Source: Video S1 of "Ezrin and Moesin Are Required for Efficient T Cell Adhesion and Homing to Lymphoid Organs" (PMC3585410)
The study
The authors make mouse CD4+ T cell blasts lacking the actin-binding ERM proteins ezrin (conditional gene deletion) and moesin (siRNA, about 10–20% of the protein left), and test how these cells adhere, migrate and travel to lymphoid organs compared with control cells.

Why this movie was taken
To watch both kinds of T cell inside the same lymph node. Control cells were stained with CMTMR and ERM-deficient cells with CFSE, mixed 1:1 and injected into the tail vein of C57Bl/6 mice. After 1 hour, peripheral lymph nodes were removed, kept in warm oxygenated medium and imaged by multi-photon microscopy. CMTMR (control) should be red and CFSE (ERM-deficient) green; this caption does not name the colours, but another movie in the paper uses that scheme. The paper does not explain the yellow material. Single panel, 2D projection of a stack about 50 µm thick (steps about 5 µm), one stack per minute. The printed clock runs 00:00 to 00:46, apparently hours:minutes. Scale bar 50 µm.

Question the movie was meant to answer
How do control and ERM-deficient T cells behave within the lymph node, and do they differ?

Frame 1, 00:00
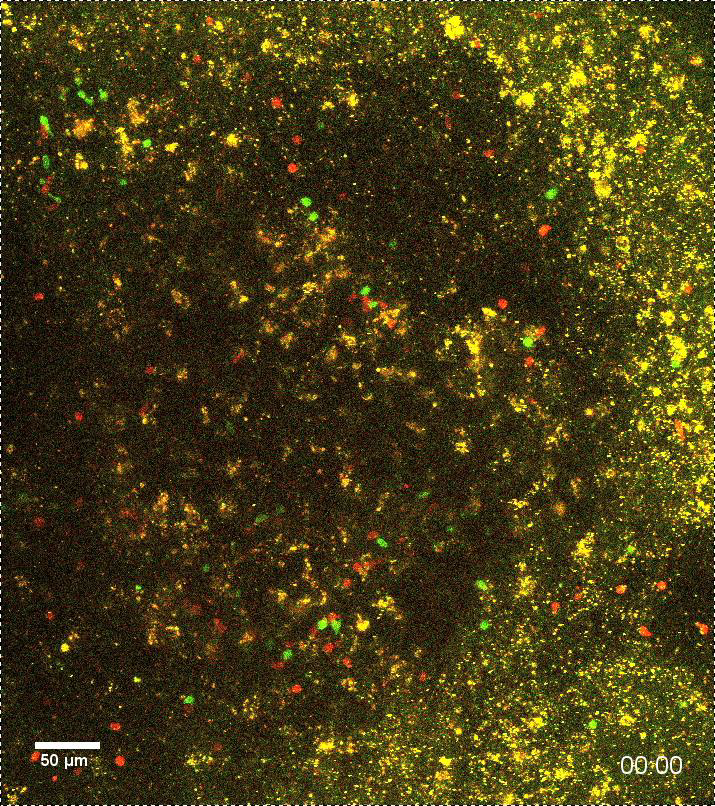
This is an explanted lymph node holding two populations of transferred CD4+ T cell blasts, which circulating T cells normally enter by rolling and arresting in high endothelial venules, crossing the wall and then crawling through the stromal network. That crawling depends on polarity, with an actin-rich leading edge and a contractile rear. Ezrin and moesin tie the plasma membrane to cortical actin, and in other T cell work they influence membrane tension and uropod formation (PMC3619129 for the uropod). Losing them could therefore alter entry, polarization or crawling, and mixing both populations in one node exposes them to the same environment.

About an hour after injection, CMTMR-labelled control cells and CFSE-labelled ERM-deficient cells are both present, so ERM loss has not abolished homing. Control cells look more numerous, but one field cannot establish an entry defect. The two types intermingle, some in small mixed groups. One mixed string, whose cells are mostly compact at this moment, and a shorter file with a few elongated cells opposite the autofluorescent flank may each lie in or along a vessel, though no vessel is labelled. Many cells are compact, about 7–10 µm across. The material bright in both channels is probably autofluorescent macrophages or stroma, densest along one flank that may be medulla or capsule. Motility cannot yet be judged.

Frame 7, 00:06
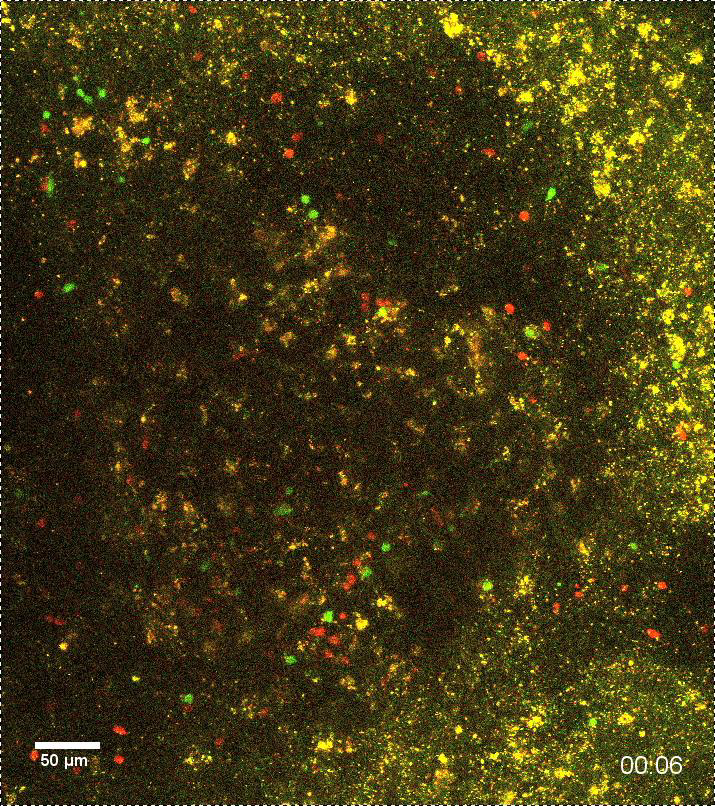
Cells of both genotypes are crawling, so losing ezrin and moesin has not abolished interstitial motility. An explant has no blood flow and the autofluorescent tissue stays in register, so these displacements are probably active migration, driven by actin protrusion and rear contraction.

Behaviour varies within each population. One control cell beside the autofluorescent flank moves almost 20 µm while the neighbouring ERM-deficient cell stays put, but the latter changes shape, so its cortex is still dynamic. Elsewhere, an ERM-deficient cell travels nearly 40 µm in four minutes before leaving view, and another near the flank pauses and turns back. Several control cells and a pair of ERM-deficient cells barely move.

The mixed string carries traffic. One ERM-deficient cell leaves its neighbour and crawls about 33 µm along it from 00:01 to 00:04, roughly 11 µm/min, then stops, while control cells close up into a chain around it and loosen again. In the file opposite the flank, another ERM-deficient cell covers about 38 µm from 00:03 to 00:06. Both lines may be shared tracks, such as vessel walls or stromal fibres. Six minutes of movement is too little to compare average speeds.

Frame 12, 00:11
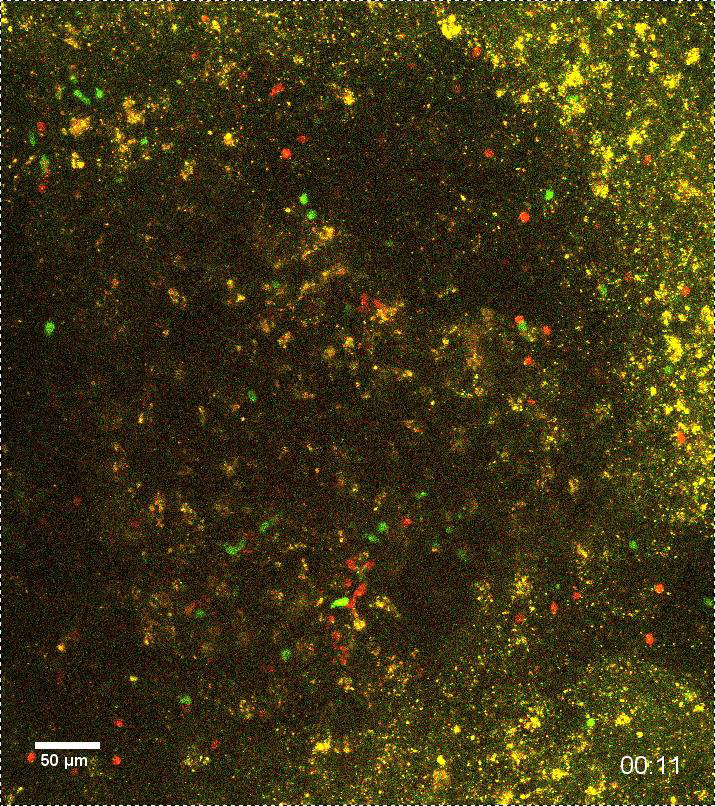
ERM-deficient T cells polarize, crawl and turn without full ezrin and moesin, so the cortex can still build a front and retract a rear, perhaps using other membrane-actin linkers or the residual moesin. The clearest case is in the file opposite the autofluorescent flank: the elongated ERM-deficient cell runs outward until 00:08, turns, and comes back about 42 µm by 00:11, roughly 14 µm/min, passing a control cell that stays put. In the mixed string, another elongates and advances about 30 µm in three minutes, then reverses for about 15 µm, while elongated control cells shift around it. Two-way movement without blood flow supports active crawling, perhaps along a vessel wall or stromal track.

Outside the string, two elongated ERM-deficient cells head the same way, covering roughly 30 and 45 µm, and a third travels about 35 µm before slowing. These speeds are in the range known for T cells in nodes, where averages can exceed 10 µm/min (PMC4865483). A control cell covers about 20 µm, mostly in the last two minutes. Rounded cells of both types barely move, so motility state varies more obviously than genotype, though these few tracks cannot exclude a modest defect.

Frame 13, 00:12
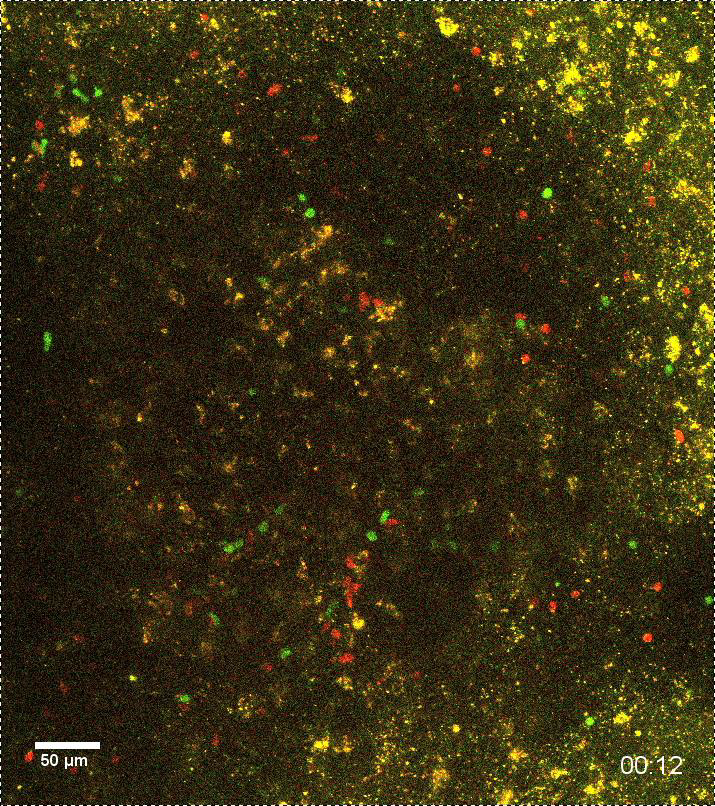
ERM-deficient T cells keep crawling over this minute, while many cells of both genotypes hold position. One isolated ERM-deficient cell changes from compact to elongated as it shifts about 10 µm, consistent with the cortex setting up a front and rear despite little ezrin or moesin. Another beside the autofluorescent flank moves a similar distance. A control cell near the mixed string advances about 12 µm to lie against an ERM-deficient neighbour, so both genotypes manage comparable steps here. The compact mixed group near the flank and the ERM-deficient pair stay put, perhaps paused or not yet polarized.

The bright ERM-deficient cell in the string is no longer evident, leaving at most a faint candidate. This cannot be read as exit: much autofluorescent material changes at the same moment, and parked cells of both genotypes that had held steady brightness go dark within this one minute, so the imaged depth has probably shifted.

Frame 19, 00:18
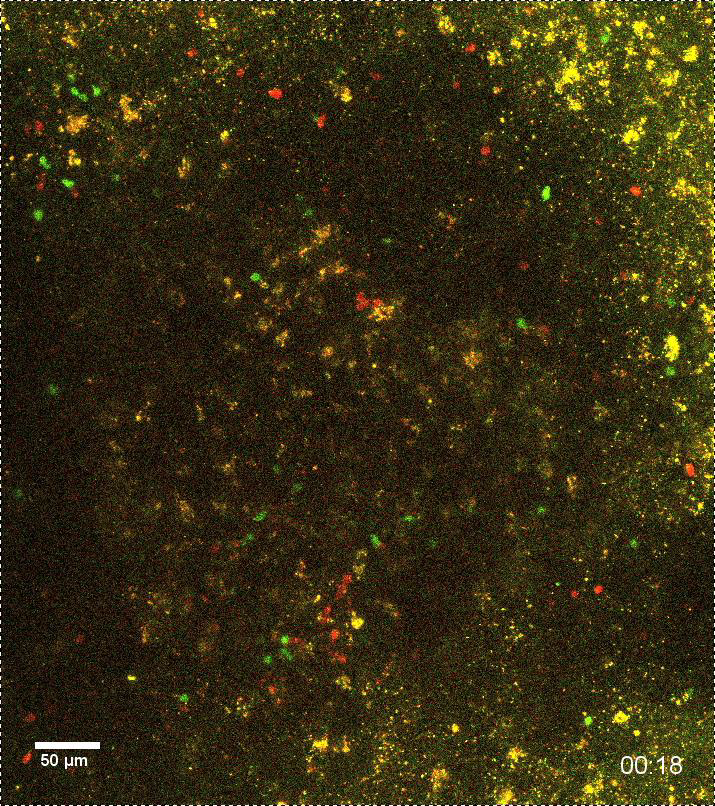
T cells of both genotypes switch between pausing and crawling, so motility looks more like a changing state than a fixed trait of each cell. In the mixed string, an ERM-deficient cell is compact beside control cells, elongates at about 00:15, advances roughly 30 µm by 00:17, then rounds up and stops against a stationary ERM-deficient neighbour. Another, at the string's far end, sits round for about five minutes before starting to elongate at 00:18. In the file opposite the autofluorescent flank, an ERM-deficient cell runs outward about 50 µm from 00:13 to 00:17 and rounds up where the earlier run turned at 00:08, as if the track ends or is blocked there, though overlaps leave its identity uncertain. The cortex can thus probably build and dismantle polarity repeatedly with little ezrin or moesin.

A control cell beside the flank behaves similarly, barely moving until 00:15, then covering about 15–18 µm in three minutes. Control cells in the string stretch and shift as a file, still suggesting a shared track. The compact mixed group near the flank keeps its ERM-deficient cell while its control cells fade, two of them in place. Parked cells of both genotypes elsewhere dim in the same minutes, so drift out of the imaged depth explains this better than control cells crawling away.

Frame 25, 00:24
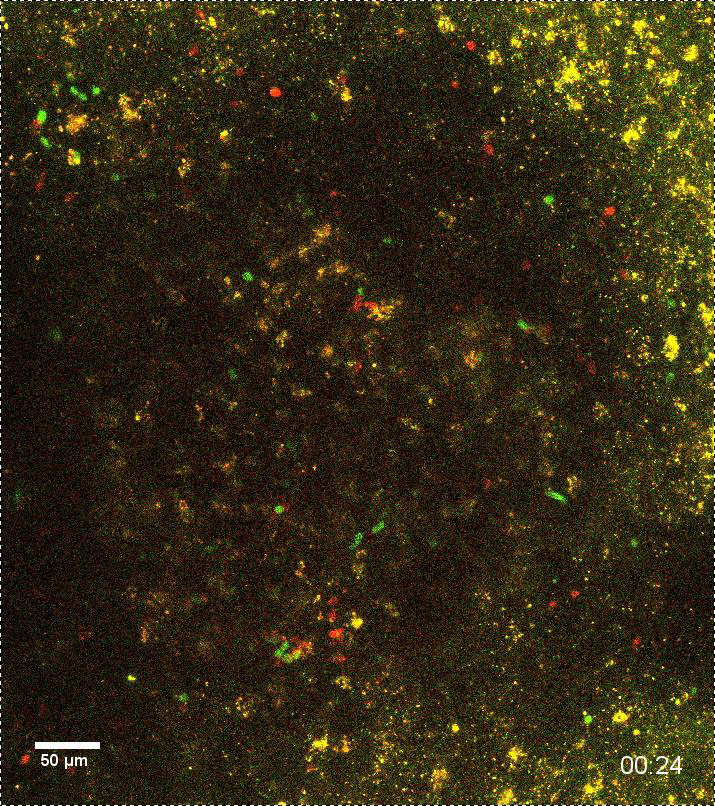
Control and ERM-deficient T cells keep alternating between pausing and crawling, which supports motility being a changing state in both genotypes. Control cells can run fast: one near a second autofluorescent border stretches and covers about 43 µm from 00:20 to 00:23, roughly 14 µm/min, past parked control neighbours. Beside the main flank, another rests until about 00:21, then covers about 20 µm in three minutes. In the file opposite the flank, an ERM-deficient cell turns at 00:18 and the line's traffic comes back about 65 µm by 00:22; two cells overlap at 00:20, so this could be one fast run or a relay. An ERM-deficient cell apart from the string holds nearly still until 00:22, then stretches into a rod and shifts about 10–15 µm.

In the mixed string, the local traffic nets little distance. ERM-deficient cells at the far end elongate, touch, round up and separate again. At the other end, three ERM-deficient cells gather by 00:21, and control cells extend toward them and form a tight mixed cluster. Contacts, crowding or a shared stromal site might hold them there, although overlap in a 2D projection can mimic contact. The isolated ERM-deficient pair fades in place and is barely visible by 00:24, while a control cell stays parked and bright, so pausing is not specific to ERM loss.

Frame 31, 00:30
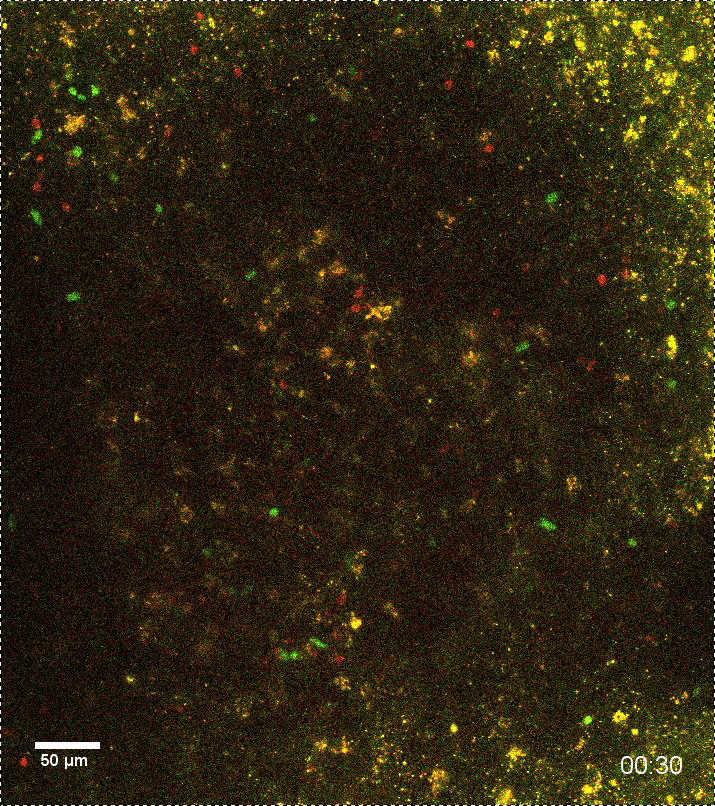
T cells of both genotypes sustain runs of crawling, and ERM-deficient cells can keep pace with control cells, so the leading-edge and rear machinery evidently still works with little ezrin or moesin. The control cell beside the autofluorescent flank that started moving around 00:21 now advances almost every minute along a curve, covering roughly 55–60 µm. A control cell near the second border covers about 30 µm from 00:26 to 00:28. In the file opposite the flank, an ERM-deficient cell runs outward about 50 µm from 00:26 to 00:29, roughly 17 µm/min, then pauses at the place where earlier runs turned at 00:08 and 00:18, which strengthens the idea of a bounded track. Two other ERM-deficient cells slow, reorient and move off along a new axis, one about 17 µm, probably by rebuilding a front elsewhere.

In the mixed string, the two ERM-deficient cells at the far end are no longer there, while three lie at the other end. At least one has probably crawled between them, though identities are uncertain. The tight mixed cluster has loosened. Fewer control cells remain visible, but several parked control cells and a parked ERM-deficient cell go dark together at 00:28 along with nearby autofluorescence, so a depth shift could explain their loss.

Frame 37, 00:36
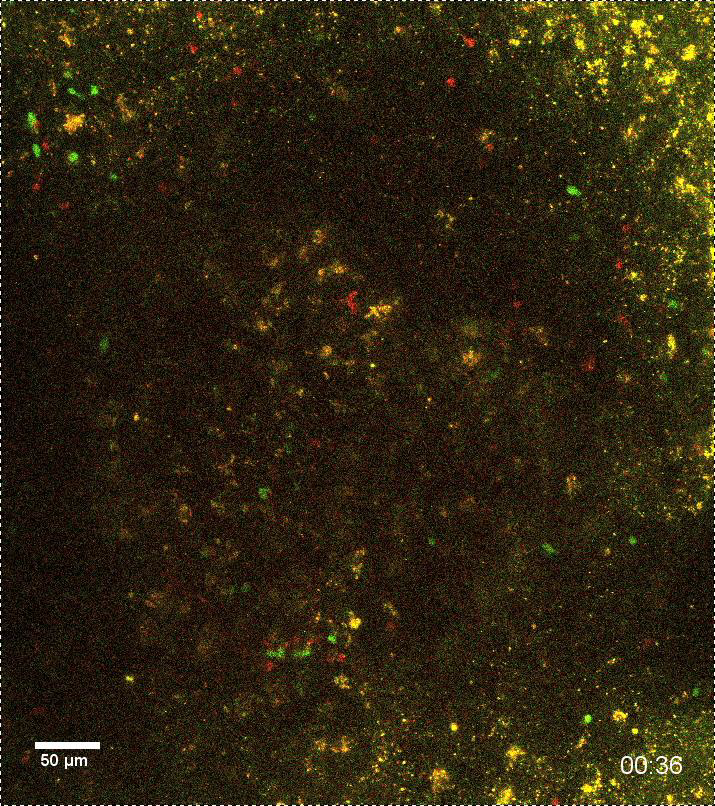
ERM-deficient T cells can crawl fast as well as persistently. In the file opposite the autofluorescent flank, one turns at the usual outer point, stretches into a rod and comes back roughly 50 µm between 00:30 and 00:33, about 17 µm/min, as fast as the outward run just before and a little above the quickest control run so far. It then meets a second ERM-deficient cell, after which their identities become uncertain. Rapid front extension and rear retraction therefore probably need little ezrin or moesin, though residual moesin could contribute.

Elsewhere, an ERM-deficient cell travels about 40 µm farther from that group. Beside the flank, an ERM-deficient cell that had stayed within a few micrometres since the start sets off at about 00:31, covers roughly 24 µm by 00:36 and turns sharply on the way, so a parked cell need not be dead or incapable of polarizing. A control cell beside the flank covers about 20–25 µm by 00:33–00:34. Next to an autofluorescent cell, control cells remain in place but form a forked shape, either one cell with two protrusions or two touching.

In the mixed string, three ERM-deficient cells rearrange without dispersing. Parked cells of both types persist, so the spread within each genotype still exceeds any visible difference between them.

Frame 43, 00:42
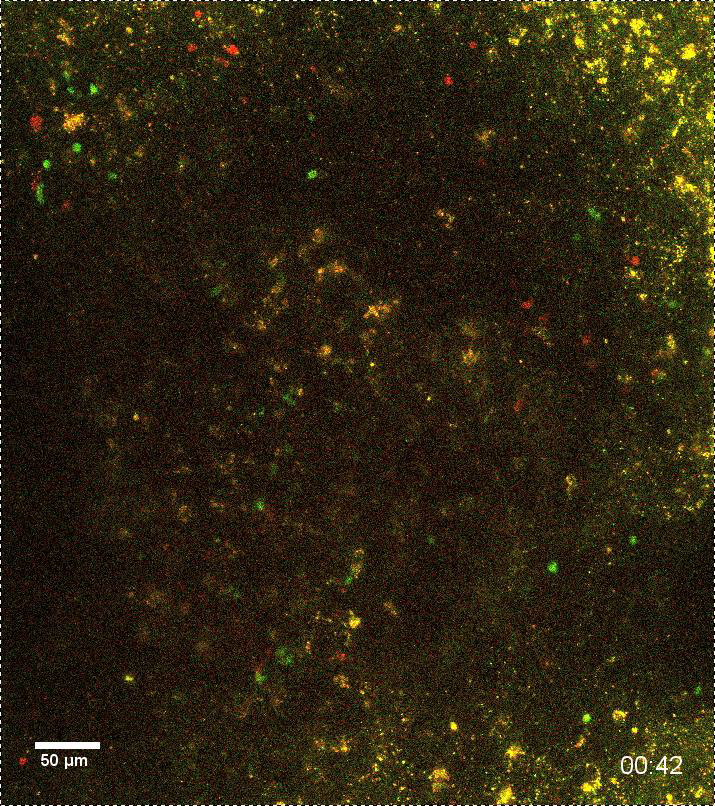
ERM-deficient T cells still crawl in sustained runs, meet and separate, while others stay parked. One dim cell in open parenchyma glides about 34 µm from 00:36 to 00:39, roughly 11 µm/min, before fading. In the file opposite the autofluorescent flank, two ERM-deficient cells advance outward, overlap around 00:38–00:39 and separate by 00:40. The leading position shifts about 40 µm to the same outer point as before, then backs up about 10 µm, although the overlap leaves identities uncertain. Beside the flank, the ERM-deficient cell that set off at about 00:31 creeps until 00:39, then covers nearly 20 µm, so leaving the parked state lasts.

One ERM-deficient cell has probably crawled back along the mixed string: it moves away from the cluster from 00:36, and by 00:39 one lingers about 40 µm on, at an autofluorescent cell near the string's far end. That reverses the traffic seen around 00:28, so the string too is used in both directions, while two other cells still cluster and part at the near end.

The forked control cell becomes compact by 00:38, then disappears at 00:39, while another ERM-deficient cell brightens in place. With most nearby autofluorescence steady, both may be moving in depth, which this projection cannot track, so genotype speeds remain unresolved.

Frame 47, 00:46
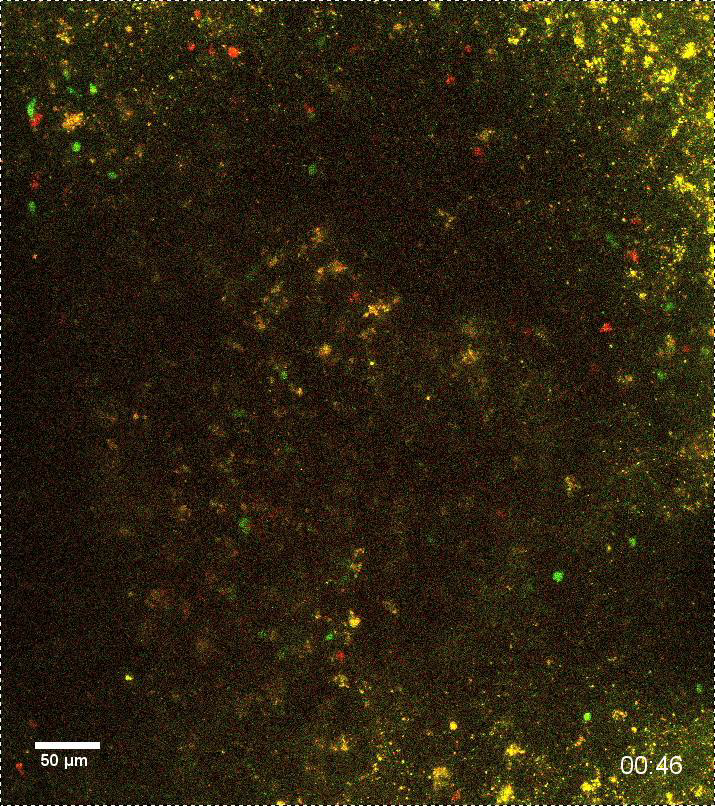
ERM-deficient T cells are still crawling fast at the end of the recording. In the file opposite the autofluorescent flank, two overlap around 00:43. One then stretches into a rod and covers about 45–50 µm by 00:46, roughly 16 µm/min, sliding past a control cell that barely moves, while another shifts slowly the opposite way. The overlap leaves identities uncertain, but this further run near the earlier 17 µm/min peak strengthens the case that fast crawling needs little ezrin or moesin. Beside the flank, the cell that set off at about 00:31 covers another 20 µm or so.

In the mixed string, an ERM-deficient cell elongates at 00:44 and advances about 35 µm, lying beside a control cell in the last frame. A control cell near the flank creeps about 20 µm. Two others come into view beside autofluorescent cells, within about 10 µm of where resting control cells faded at 00:37–00:39, so these may be the same cells returning to the imaged depth.

Several ERM-deficient cells and several control cells remain parked throughout. Over 46 minutes both genotypes crawl, pause and turn with no gross difference visible; a modest defect would require three-dimensional tracking of many cells.

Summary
T cell blasts crawl through the node by extending an actin-rich front and retracting a contractile rear. At 00:00, control and ERM-deficient cells are already intermingled, so cells with little ezrin or moesin can home here. Both types then alternate between compact pauses and elongated runs; in cells that can be followed, the median net movement over three minutes is under 2 µm in both, so most are parked at any moment. ERM-deficient cells elongate, advance and reverse by 00:11, and one rounds up again after a run at 00:17–00:18. A control cell beside the autofluorescent flank creeps, rests until about 00:21, then travels roughly 80 µm along a curve by 00:30. The quickest runs are similar: ERM-deficient cells reach about 17 µm/min at 00:26–00:29 and 00:30–00:33 and 16 µm/min at 00:43–00:46, and a control cell about 14 µm/min at 00:20–00:23. Mixed files and clusters form, loosen and re-form, while some cells stay parked. With no blood flow, these movements are probably active. Polarity can therefore be rebuilt with little ezrin or moesin, perhaps through other membrane–actin linkers or residual moesin; macrophages lacking all three ERM proteins also migrate normally (PMC11535515). Interior autofluorescence and many control cells fade over time, so disappearance cannot be read as exit.

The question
The movie answers this partly. ERM-deficient cells are present beside control cells at 00:00, and both genotypes polarize, crawl, turn and pause, with no gross difference visible. The clearest evidence is 00:11 (elongated cells of both types), 00:20–00:30 (the fast and the long control runs) and 00:26–00:33 and 00:43–00:46 (fast ERM-deficient runs). Variation within each genotype exceeds any visible difference between them. The movie cannot exclude a modest defect in speed, directionality or entry: tracks are few, some identities are lost in overlaps, depth is collapsed, and one field cannot measure homing efficiency. Dye is also tied to genotype here, and CFSE and CMTMR themselves alter T cell speed in nodes (PMC4431811). The fast runs are single examples, several of them on one file, so they do not show that either genotype is faster.

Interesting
First, ERM-deficient cells repeatedly run out and back along one file opposite the flank, turning at the same place at about 00:08, 00:18, 00:30 and 00:41 while two control cells on it stay parked; traffic in the mixed string also goes both ways. A bounded space such as a vessel lumen or the perivascular channel, where T cells crawl after crossing the endothelium (PMC9715433), would fit. I am confident of the repeated turning but unsure of the substrate and of whether one cell or a relay does it; labelling venules, lymphatics and reticular cells would test it.

Second, several ERM-deficient cells stay parked from 00:00 to 00:46, including a pair near that file and single cells near autofluorescent borders, shifting little beyond tissue drift. Some control cells do the same, so parking is not specific to ERM loss. It can be reversible: one ERM-deficient cell beside the flank holds still for half an hour, sets off at about 00:31 and ends nearly 60 µm away. Another ERM-deficient pair, in the interior, fades in place by 00:24. Parking could reflect adhesion, poor viability or weak polarity. Viability dyes, integrin blockade and dye-swapped tracking would help.

Third, about six control cells near a second autofluorescent border at 00:00 are no longer visible by 00:46, while some ERM-deficient cells remain nearby. Most of these controls hold steady brightness and then go dark within a minute or a few, mainly around 00:18 and 00:28; one goes out at 00:18 and returns by 00:21. Parked cells of both genotypes elsewhere go dark in similar steps, and other parked control cells stay bright to the end. That favours tissue moving in depth over dye bleaching or control cells leaving. I am fairly confident of this; drift-corrected, deeper stacks would test it.

